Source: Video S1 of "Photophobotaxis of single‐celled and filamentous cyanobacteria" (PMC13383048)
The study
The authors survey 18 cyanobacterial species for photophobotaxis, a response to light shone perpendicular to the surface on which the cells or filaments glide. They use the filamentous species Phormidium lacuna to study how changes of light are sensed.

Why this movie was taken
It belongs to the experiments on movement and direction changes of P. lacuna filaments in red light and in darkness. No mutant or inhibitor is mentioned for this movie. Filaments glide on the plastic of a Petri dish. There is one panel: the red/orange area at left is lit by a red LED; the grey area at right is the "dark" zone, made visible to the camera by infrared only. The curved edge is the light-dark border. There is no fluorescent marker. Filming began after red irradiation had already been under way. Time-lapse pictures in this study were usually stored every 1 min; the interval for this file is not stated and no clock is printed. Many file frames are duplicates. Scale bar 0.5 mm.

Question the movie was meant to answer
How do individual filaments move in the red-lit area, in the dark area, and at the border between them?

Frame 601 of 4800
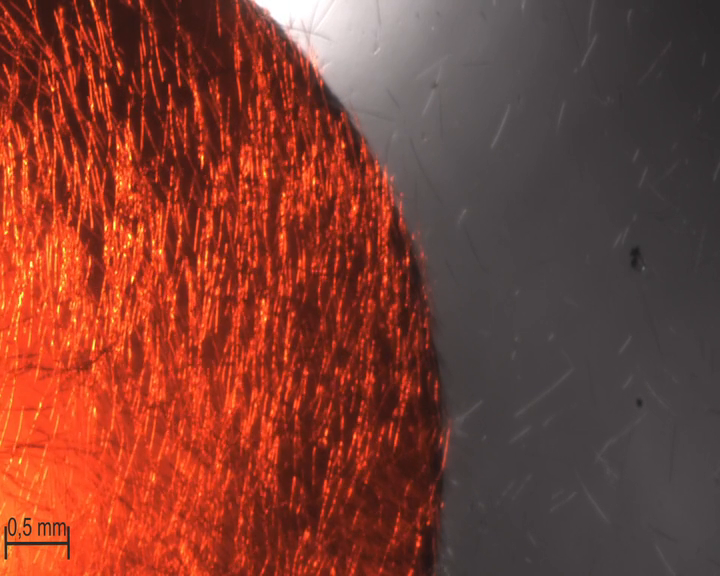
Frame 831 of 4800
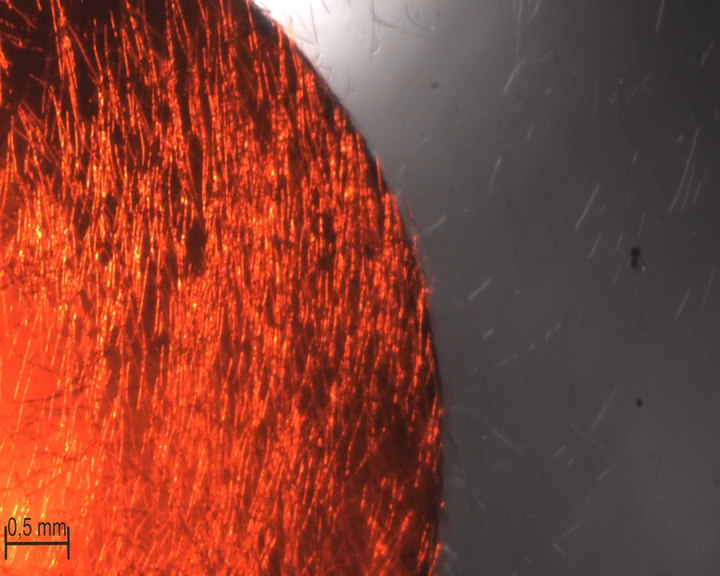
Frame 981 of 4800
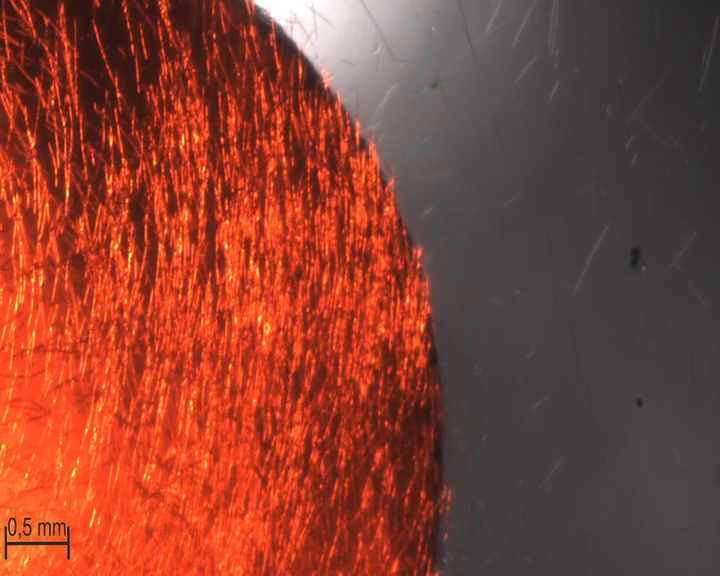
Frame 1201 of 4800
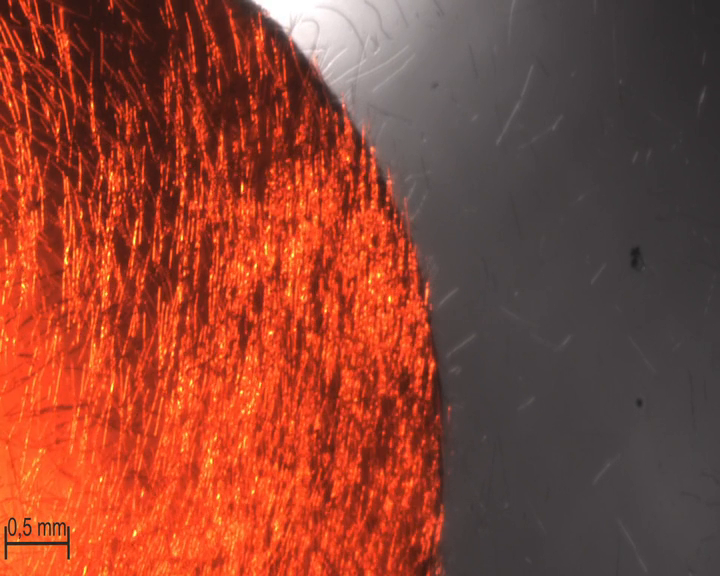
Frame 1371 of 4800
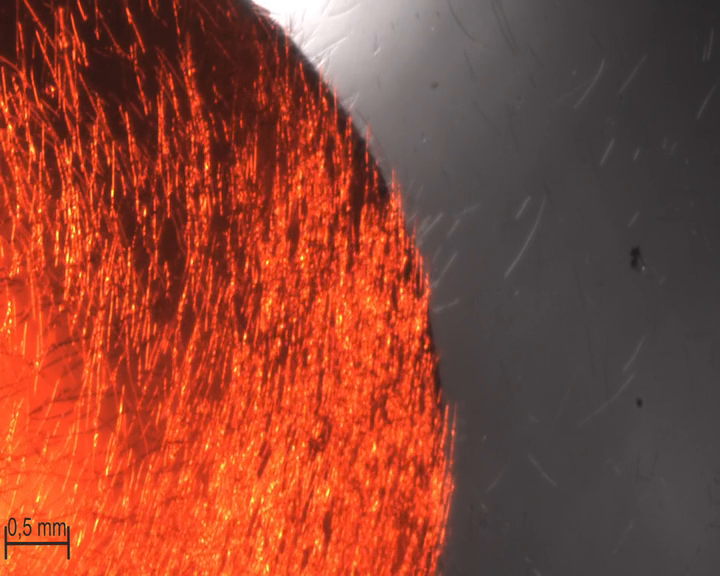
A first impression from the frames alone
A zone of crowding travels from the interior to the border twice. Seen: bright lengthwise threads fill the middle interior near 959-981, then the lower interior near 1371, then the lower border near 1643-1780, leaving a thin interior behind. They clear by 2361-2961. The order repeats near 3690, 3960 and 4250-4380, the second time covering more of the border. Inference: from the scale bar the crowd shifts roughly 2 mm over about 760 file frames, whereas dark-zone filaments glide about 0.07 mm per eight file frames. The crowd therefore advances clearly more slowly than a persistently gliding filament, so it is probably not one cohort running straight. It could be a density or reversal wave, net drift among many back-and-forth runs, or a wave of turning. The background predicts accumulation, not a moving, repeating zone. Two passes do not establish a rhythm.

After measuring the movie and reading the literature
Filament crowd sweeps slowly outward, twice
In one movie of gliding cyanobacteria in a spot of red light, a bright, crowded-looking band travels from the interior to the edge, clears, and does so once more about 340 movie steps later (probably 4 to 6 hours); whether filaments really pile up there or partly turn into view is not settled.

Photophobotactic cyanobacteria are expected to gather in a lit area because they reverse on leaving it. The first reader noted that in this movie of Phormidium lacuna the crowd does not stay put. As a brightness and coverage pattern this is confirmed, for 2 passes in 1 movie. Coverage in the middle border region climbs from 0.19 to 0.89, drops to 0.05 and returns to 0.98; the lower border goes 0.11, 0.98, 0.02, 1.00. Interior regions peak before border regions both times. In 251 of 262 usable blocks the delay fits a plane with R2 0.95, moving outward at 22-28 um per kept frame; the interval is about 341 kept frames. Dust is fixed, dark-zone brightness steady, and frames are neither looped nor visibly spliced.

What is missing comes first for the meaning. There is no orientation-independent count, no tracking of radial filaments and no light map, and none can be had from this file. Filaments along the radius are nearly invisible except as dark lines over the glow, so turning could mimic crowding. Dark radial lines fall as brightness rises in two regions, which fits turning, but they are also low at the border's darkest phase, which does not. Thread counts fail when threads merge and do not confirm density. Gap filling, piled texture and a protruding edge still make real local crowding the likeliest reading, about 70%.

Dark filaments glide about 100 um per kept frame and sparse lit ones about 50. With the paper's 130 and 48 um/min, one kept frame is 0.75-1.1 min and the passes probably 4-6 h apart; there is no clock. The wave thus moves at roughly half the lit gliding speed. The reader's contrast with dark filaments exaggerated the gap.

The visible threads run along the border and the wave crosses them. Bulk texture does not shift with it, although an imposed shift was recovered. This excludes drift of the whole mat only: the measure also missed filaments seen gliding in the dark zone. Hidden radial movers remain possible.

The 2 passes differ in direction and do not prove a rhythm. The source paper describes random movement and retention only. The nearest published work, light-trapped Oscillatoria, forms a tangential ring that becomes stationary after about 10 h; its simulations contain chaotic travelling clusters. New is the ordered sweep that loads and empties the border twice. I found no such report in ten searches of open papers. Its cause is untested.

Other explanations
1. Turning wave (filaments rotate between visible tangential and nearly invisible radial), about 20%. For: radial filaments show only as dark lines over the glow; dark radial ridges fall as brightness rises in the lower region (r -0.66) and lower-interior glow (r -0.68). Bright tangential ridges follow brightness in the middle regions (r 0.81, 0.84). Against: at the deep brightness trough radial ridges in the two border regions are low, not high (about 0.15 and 0.10, maxima near 0.3). Weak, because gaps between beads and poor backlight contaminate the measure. Turning may accompany crowding.
2. Lamp, exposure, focus or stage drift, under 5%. Against: fixed dust, constant dark level, steady top-left region, position-dependent delay. Redistribution of red light by the inner mat is not excluded as a contributor; the light field was not recorded.
3. Mat lifting, folding or bubbles, about 5%. For: dense phase looks multilayered. Against: no lateral shift of the bulk texture; single threads sharp in the sparse phase. No depth data.
4. Bulk flow, under 5%. A hidden outward-moving set of radial filaments is not excluded: the texture test cannot see a minority, and they scatter little light.
5. Irregular travelling clusters that happened twice rather than a rhythm: compatible with the data, including the different directions of the 2 passes.

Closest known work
Nearest: PMC11499643 (passages opened). Oscillatoria lutea in light disks builds a tangentially ordered dense ring inside the border, fed by reversals. Same: tangential order, crowding at a light edge. Different: there density is stationary after about 10 h up to 21 h; here border coverage falls to 0.02-0.05 and returns. Its simulations with strict two-dimensional exclusion contain chaotic travelling clusters trapped intermittently at the edge, the nearest precedent for a moving crowd. Left as new: an observed, ordered interior-to-border sweep that empties and comes again, in 1 dish.
PMC8794177 (passages opened): P. lacuna photophobotaxis, random movement; no wave found.
PMC4284469 (passages opened): Phormidium sp. KS filaments go back and forth with a 5-10 min period; single filaments, far shorter.
PMC4561352 (passages opened): Oscillatoria mats aggregate within minutes and disperse; no outward sweep found.
PMC11578882 (passages opened): O. lutea patterns; no wave found.
PMC3459850 (search abstract only): Myxococcus ripples from reversal signalling; other organism.
PMC9426452 (search abstract only): rhythmic colony patterns in general.

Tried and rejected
Phase-correlation drift gave nonsense on low-contrast dust; replaced by template matching. Separate moving peaks in texture correlation were not found even in the dark zone, where filaments visibly glide, so that test says nothing on two-way speeds. Thread counts (3.7-11.3 per mm) fail when threads merge. Signed displacement along threads in the sparse phase showed no clear net drift: middle border -1.1 +/- 0.7 px, lower border 0.4 +/- 0.7, top-left 2.5 +/- 1.0 from only 36 links. Dark-zone filament area near the border varies 0.022-0.045 but glare may affect it; no claim. Dense-phase polarity could not be tracked.

